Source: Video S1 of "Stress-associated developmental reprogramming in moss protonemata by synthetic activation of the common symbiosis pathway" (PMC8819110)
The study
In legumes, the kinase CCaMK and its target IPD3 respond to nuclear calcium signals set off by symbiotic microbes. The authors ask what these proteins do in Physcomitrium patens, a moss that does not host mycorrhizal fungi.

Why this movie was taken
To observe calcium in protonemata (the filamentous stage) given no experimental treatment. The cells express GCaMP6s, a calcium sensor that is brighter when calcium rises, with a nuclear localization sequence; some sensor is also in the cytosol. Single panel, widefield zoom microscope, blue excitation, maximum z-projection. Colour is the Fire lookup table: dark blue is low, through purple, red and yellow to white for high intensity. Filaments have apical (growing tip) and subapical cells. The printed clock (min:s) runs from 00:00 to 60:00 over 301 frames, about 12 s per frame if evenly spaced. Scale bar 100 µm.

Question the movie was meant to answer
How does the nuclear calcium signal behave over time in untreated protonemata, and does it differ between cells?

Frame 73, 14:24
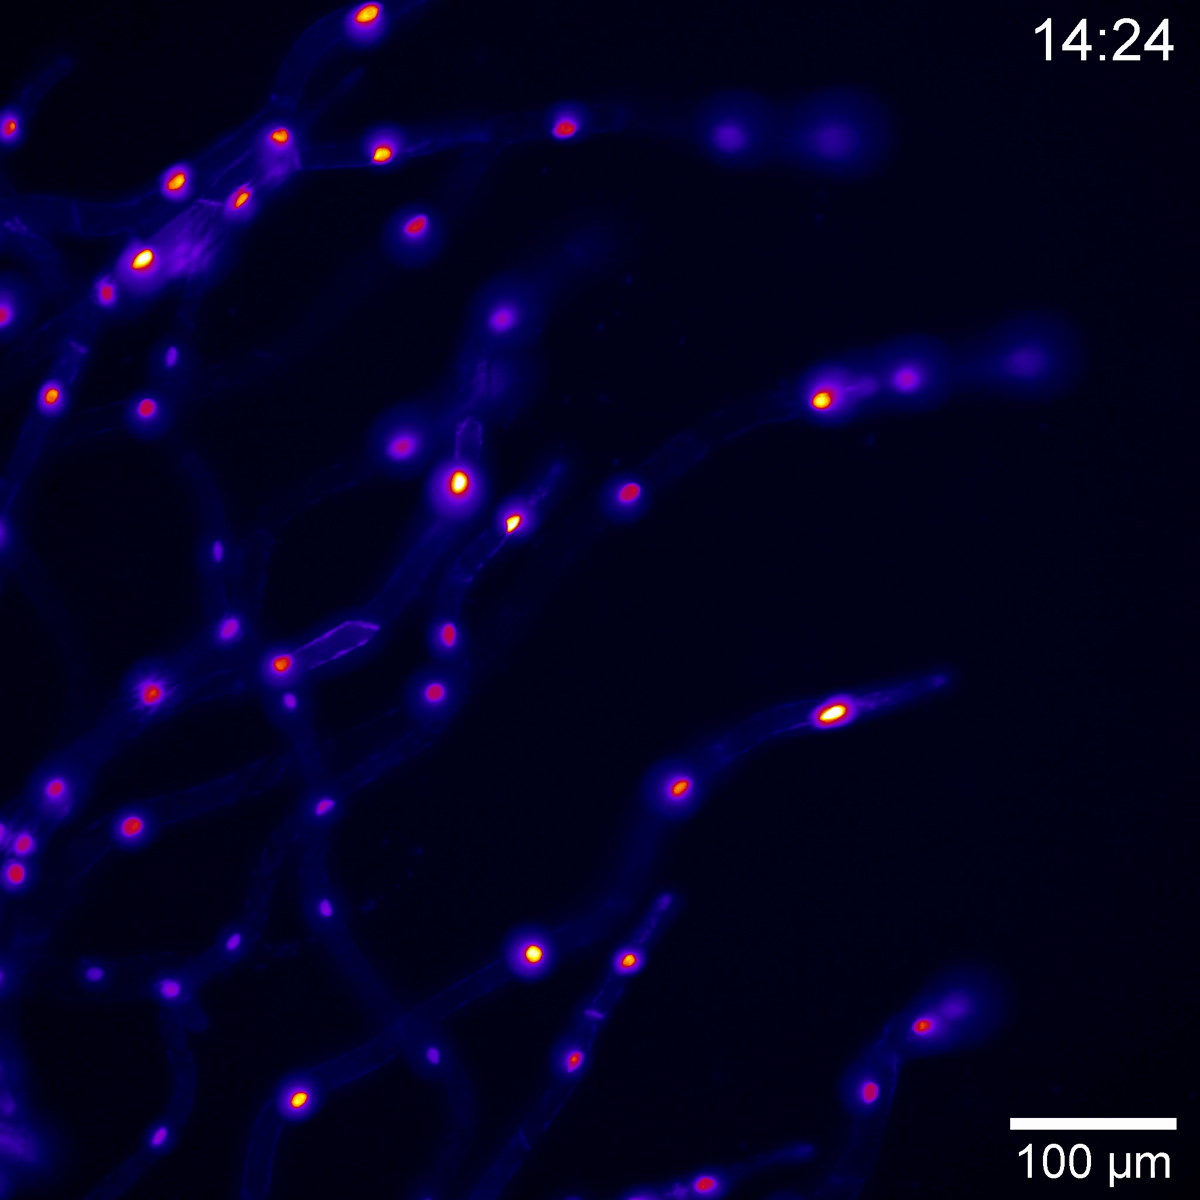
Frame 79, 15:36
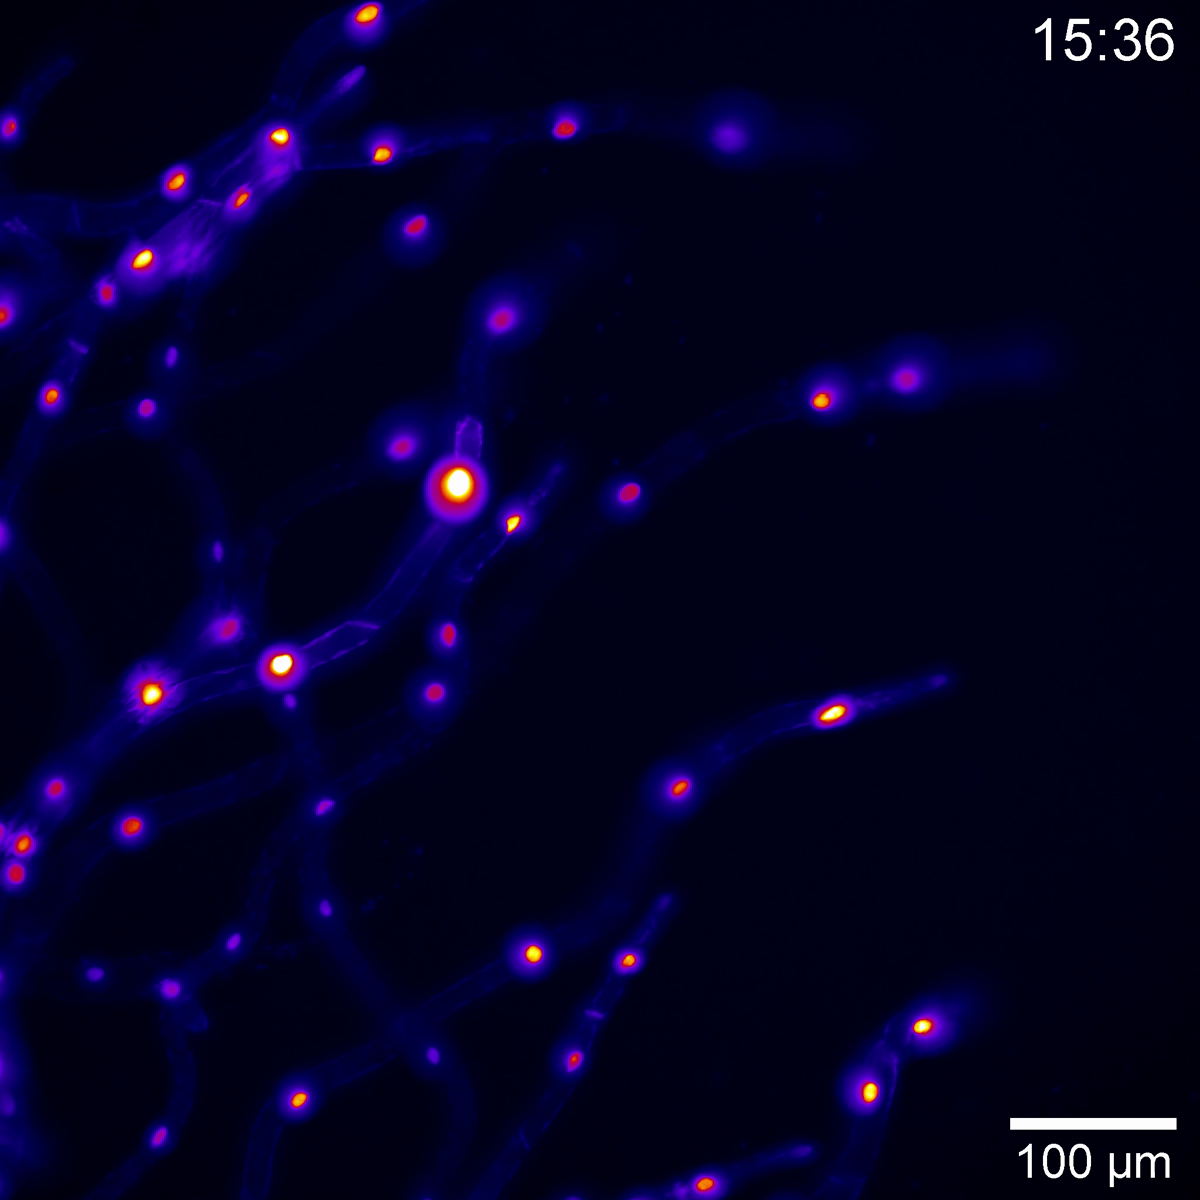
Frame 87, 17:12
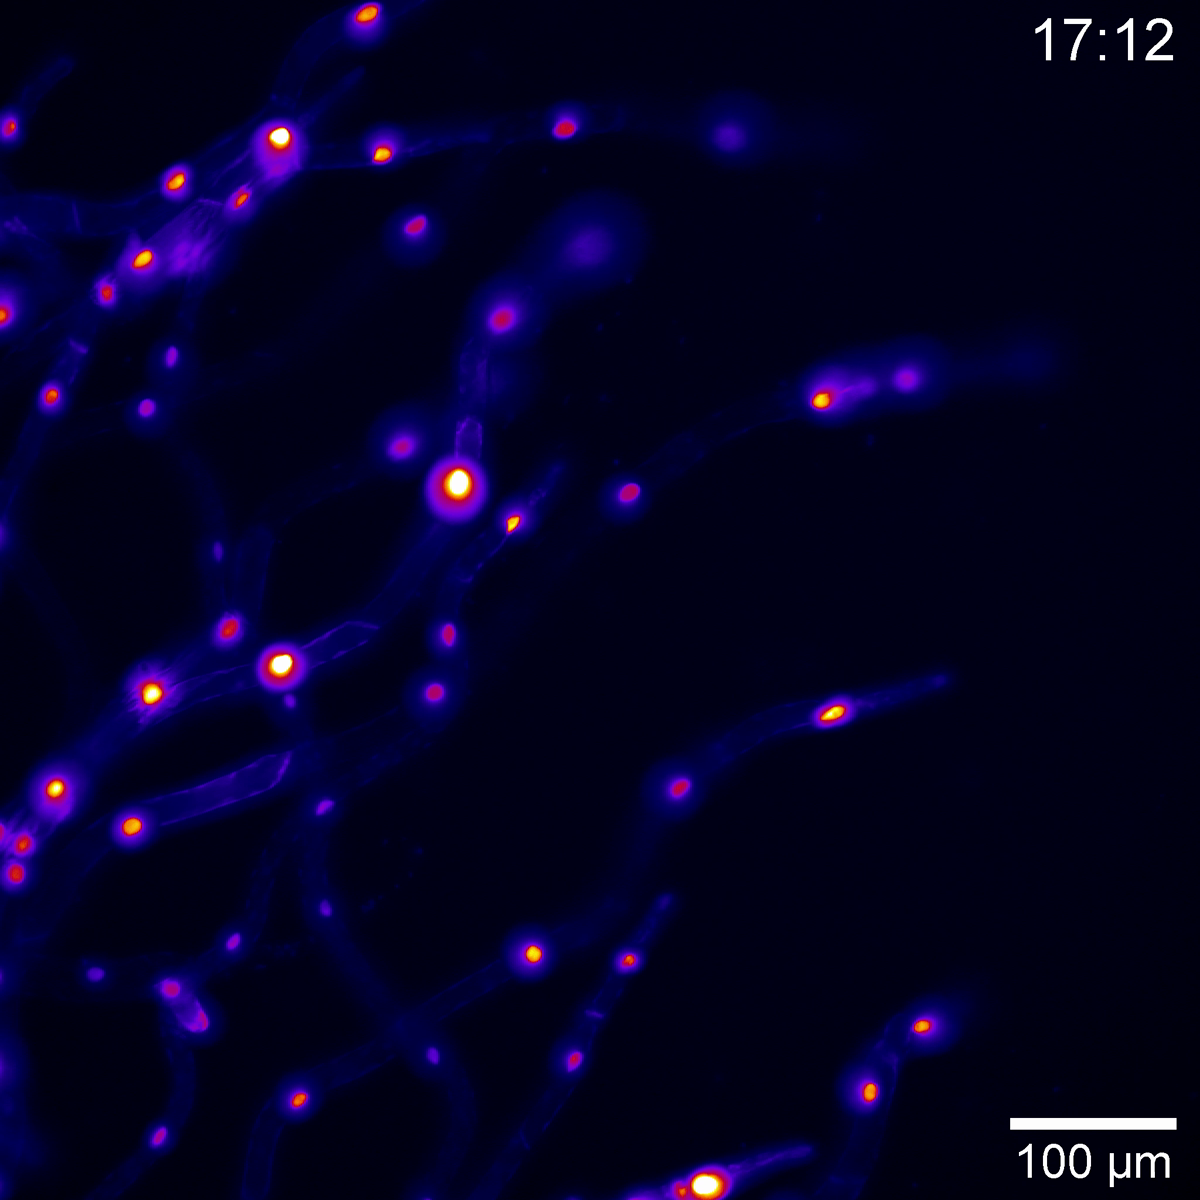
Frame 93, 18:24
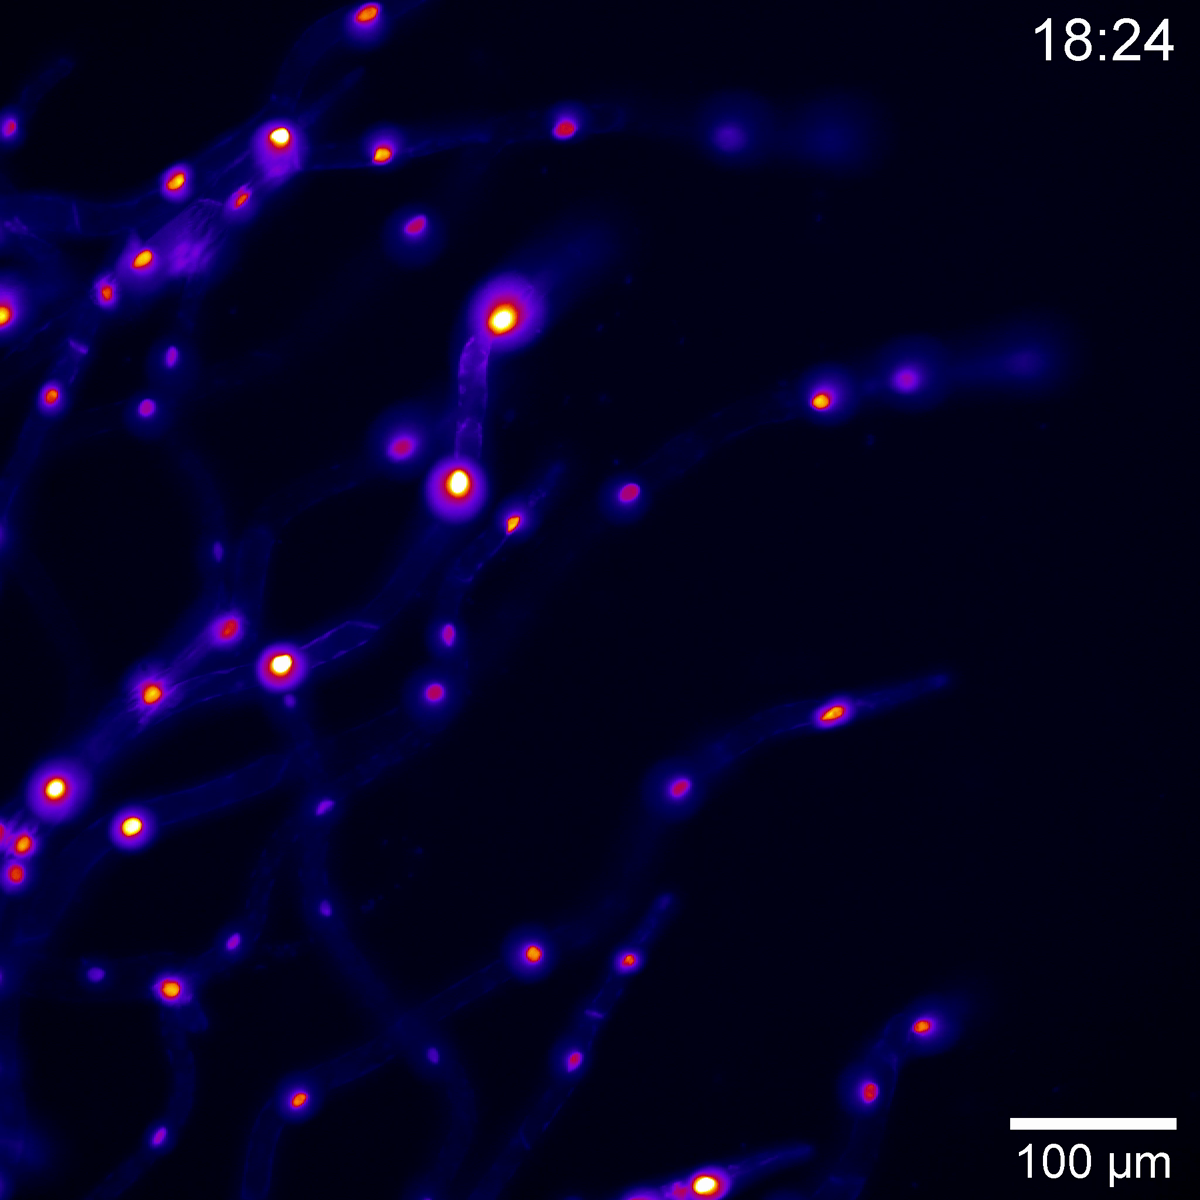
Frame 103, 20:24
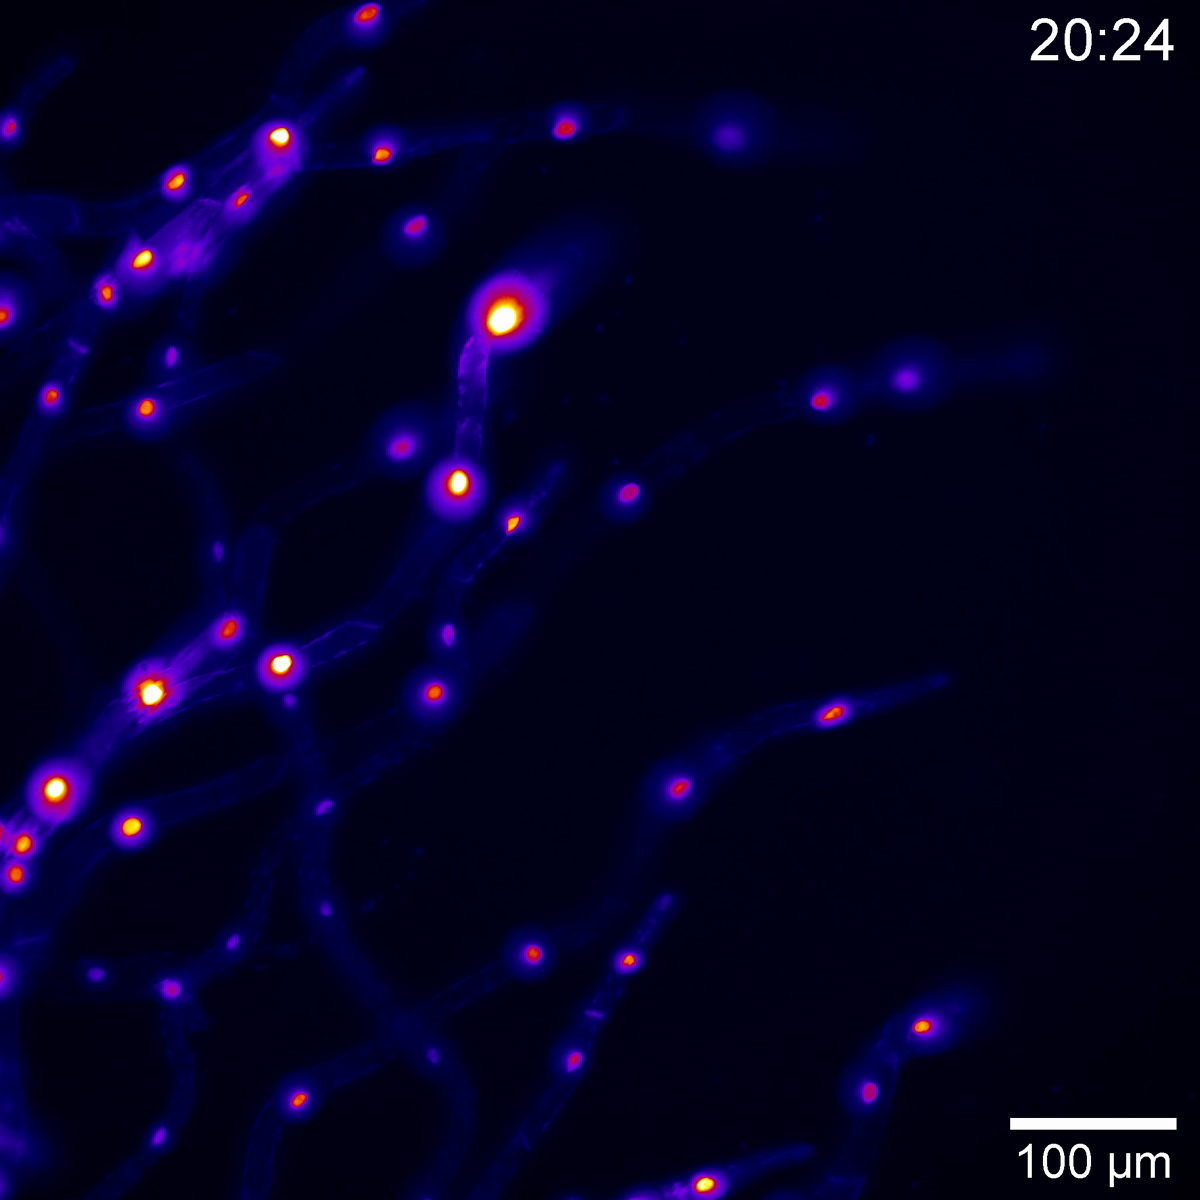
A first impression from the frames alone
Brief nuclear spikes precede a switch to a long plateau in the same nucleus. Seen: three nuclei in separate filaments give brief reversible rises and then a much longer, stronger one. The relay subapical nucleus peaks at 10:12, recovers, then stays near saturation from 15:00. The uppermost fourth nucleus spikes at 12:24 and 20:48, then plateaus from about 24:00. The second long filament's subapical nucleus peaks at 12:36, 14:36, 17:36 and 23:24, with a smaller rise near 26:00-27:24, then plateaus from about 33:24. None clearly returns to brief spiking afterwards. Inference: nuclei may have two modes, excitable and latched, with a history-dependent switch (facilitated release, weakened removal or light stress). The notes report these events singly but not as one pattern. It matters for CCaMK, which in legumes decodes spike trains; a plateau is a different input.

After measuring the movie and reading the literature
Moss nuclei: brief spikes need not precede plateaus
In one untreated moss culture a few nuclei gave short calcium rises before one large slow rise, but 17 of 24 nuclei with the large rise gave no clear short rise first, and the order seen is what the fading of short spikes across the whole field would produce.

Two results stand against simple versions of this story, so they come first. A relay from cell to cell is not established: independent neighbour tests were mostly not significant. And a simple permutation of event order did favour spikes coming first (13 of 16, 9.7 expected, p=0.035), an excess that disappeared once time hidden by clipping was removed (13 vs 13.4 expected, p=0.76). What triggers the large event was not testable.

The first reader saw three moss nuclei give short calcium rises and then one long strong rise, and proposed that a nucleus switches mode according to its past. The sequence is there in all three nuclei that fit the quoted times, although one lies on a left-hand filament rather than the uppermost, and one quoted rise (26:00-27:24) is absent.

The flat top is largely the display reaching its maximum. The surrounding halo, which does not clip, peaks and falls to half within about four minutes. The large event is still a real, slower rise: 1.2 to 7.6 times the halo amplitude of the spikes. One of the three nuclei returns to baseline, one nearly does, and one stays raised, so 'latched' is too strong.

The switch is not supported by counts. Of 24 nuclei with a large event, 7 had a clear earlier spike; nuclei without one predict about 16 over the same windows. Label shuffling gives no excess of earlier spiking and a deficit at two of three thresholds. These nuclei may be of different cell types, so I read this as no evidence for the switch, not as proof that spiking prevents it. In nine silent nuclei measured, the large events were similar in size and duration to those in four spiking ones.

Lack of later spiking is uninformative. Short spikes fade in all classes of region, with 1 to 8 small peaks after 40 min among 49 nuclei depending on threshold, and two large-event nuclei do spike again.

In one filament large events start at 17.0, 22.2, 27.8, 32.4 and 33.8 min from base to tip, and only the fourth nucleus had clear spikes. This is suggestive, but I chose the pairs after seeing the traces.

The one other movie shows the same fading of spikes; 1 of 174 nuclei clips, and only 6 lack spikes, too few to test dependence.

Figure 7A is this movie and pictures the large events, but the passages and traces I examined describe only brief spikes. Slow cell-to-cell calcium waves are known in moss after H2O2. Nothing here bears directly on CCaMK.

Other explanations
1. Spike-history switch in the nucleus. For: 7 of 24 nuclei have spikes first; uncorrected order test p=0.035. Against: 17 of 24 lack them; fewer spikers than expected; corrected order test p=0.76; nuclei with repeated spikes but no clipping event (x922,y1026: four, though it later rises slowly over 35-60 min; x868,y1092: two). Likelihood 0.05.

2. Display clipping makes the flat top. For: cores sit at the scale maximum while the halo decays. Against: the large events are 1.2-7.6 times the spikes in halo amplitude and mostly about twice as wide; some nuclei stay raised. 0.8 for the flat shape, 0.05 for the whole event.

3. A slow relay from cell to cell sets the time of the large event. For: in one filament onsets run 17.0, 22.2, 27.8, 32.4, 33.8 min base to tip; hand-traced pairs differ by 3.4 vs 10.8 min shuffled (0 of 20,000). Against: those pairs were chosen after seeing the traces; only 9 of 13 have positive delay; straight-line nearest neighbours p=0.24; along-filament nearest neighbours p=0.10-0.50 in four settings; along-filament pairs under 200 um p=0.028, 0.19, 0.029, 0.09. Unproven: 0.3.

4. Imaging light or mounting stress as trigger. For: authors suggest light stress after 30 min in Video S2; spiking fades everywhere. Against: onsets spread from 2.6 to 51 min; no low-light control. Untested; about 0.4 as a contributor, compatible with 3.

5. Unresolved fast spikes seen by a slow sensor. For: 12 s sampling. Against: the halo gives a single smooth rise and fall, while 1-2.6 min spikes are resolved in the same nuclei. 0.1.

6. Focus change or drift. Against: rises are local and staggered among resting neighbours. Main-movie drift was not measured separately. 0.03.

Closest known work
NEAREST: PMC10434737 (opened, passages). H2O2-evoked calcium waves pass from cell to cell in moss protonemata at about 5 um/s. Same: large transients moving along filaments. Differs: evoked, cytosolic GCaMP3; the apparent sequence here would be about ten times slower (0.4-0.65 um/s in one filament), and is not established.

PMC8819110 (opened): same movie; spikes described, large events only pictured.

PMC12944216 (opened, passages): cytosolic GCaMP6f; spontaneous oscillations of about 60 s, propagating waves, a sustained first response to a chitin pulse, and dependence on adaptation time. Same: brief and sustained calcium signals in protonemata and settling effects. Differs: cytosolic, chitin-driven.

PMC5595717 and PMC11839481: search results only, not opened.

Left as new: only that in this one untreated culture 24 of 49 nuclei give a large slow transient not tied to earlier spiking.

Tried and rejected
Clipped core for event size: rejected for the unclipped halo. First onset rule merged the 23:24 rise of x818,y402 with its large event; corrected by hand. Onset of x726,y136 was also set by hand. Order permutation without hidden-time correction (p=0.004-0.035): favours spikes-first, replaced by the corrected test (p=0.44-0.98); both reported. Relay tests that did not use my hand pairs: mostly not significant. One-frame steps at about 36-50 min in the second movie were seen but not explained.

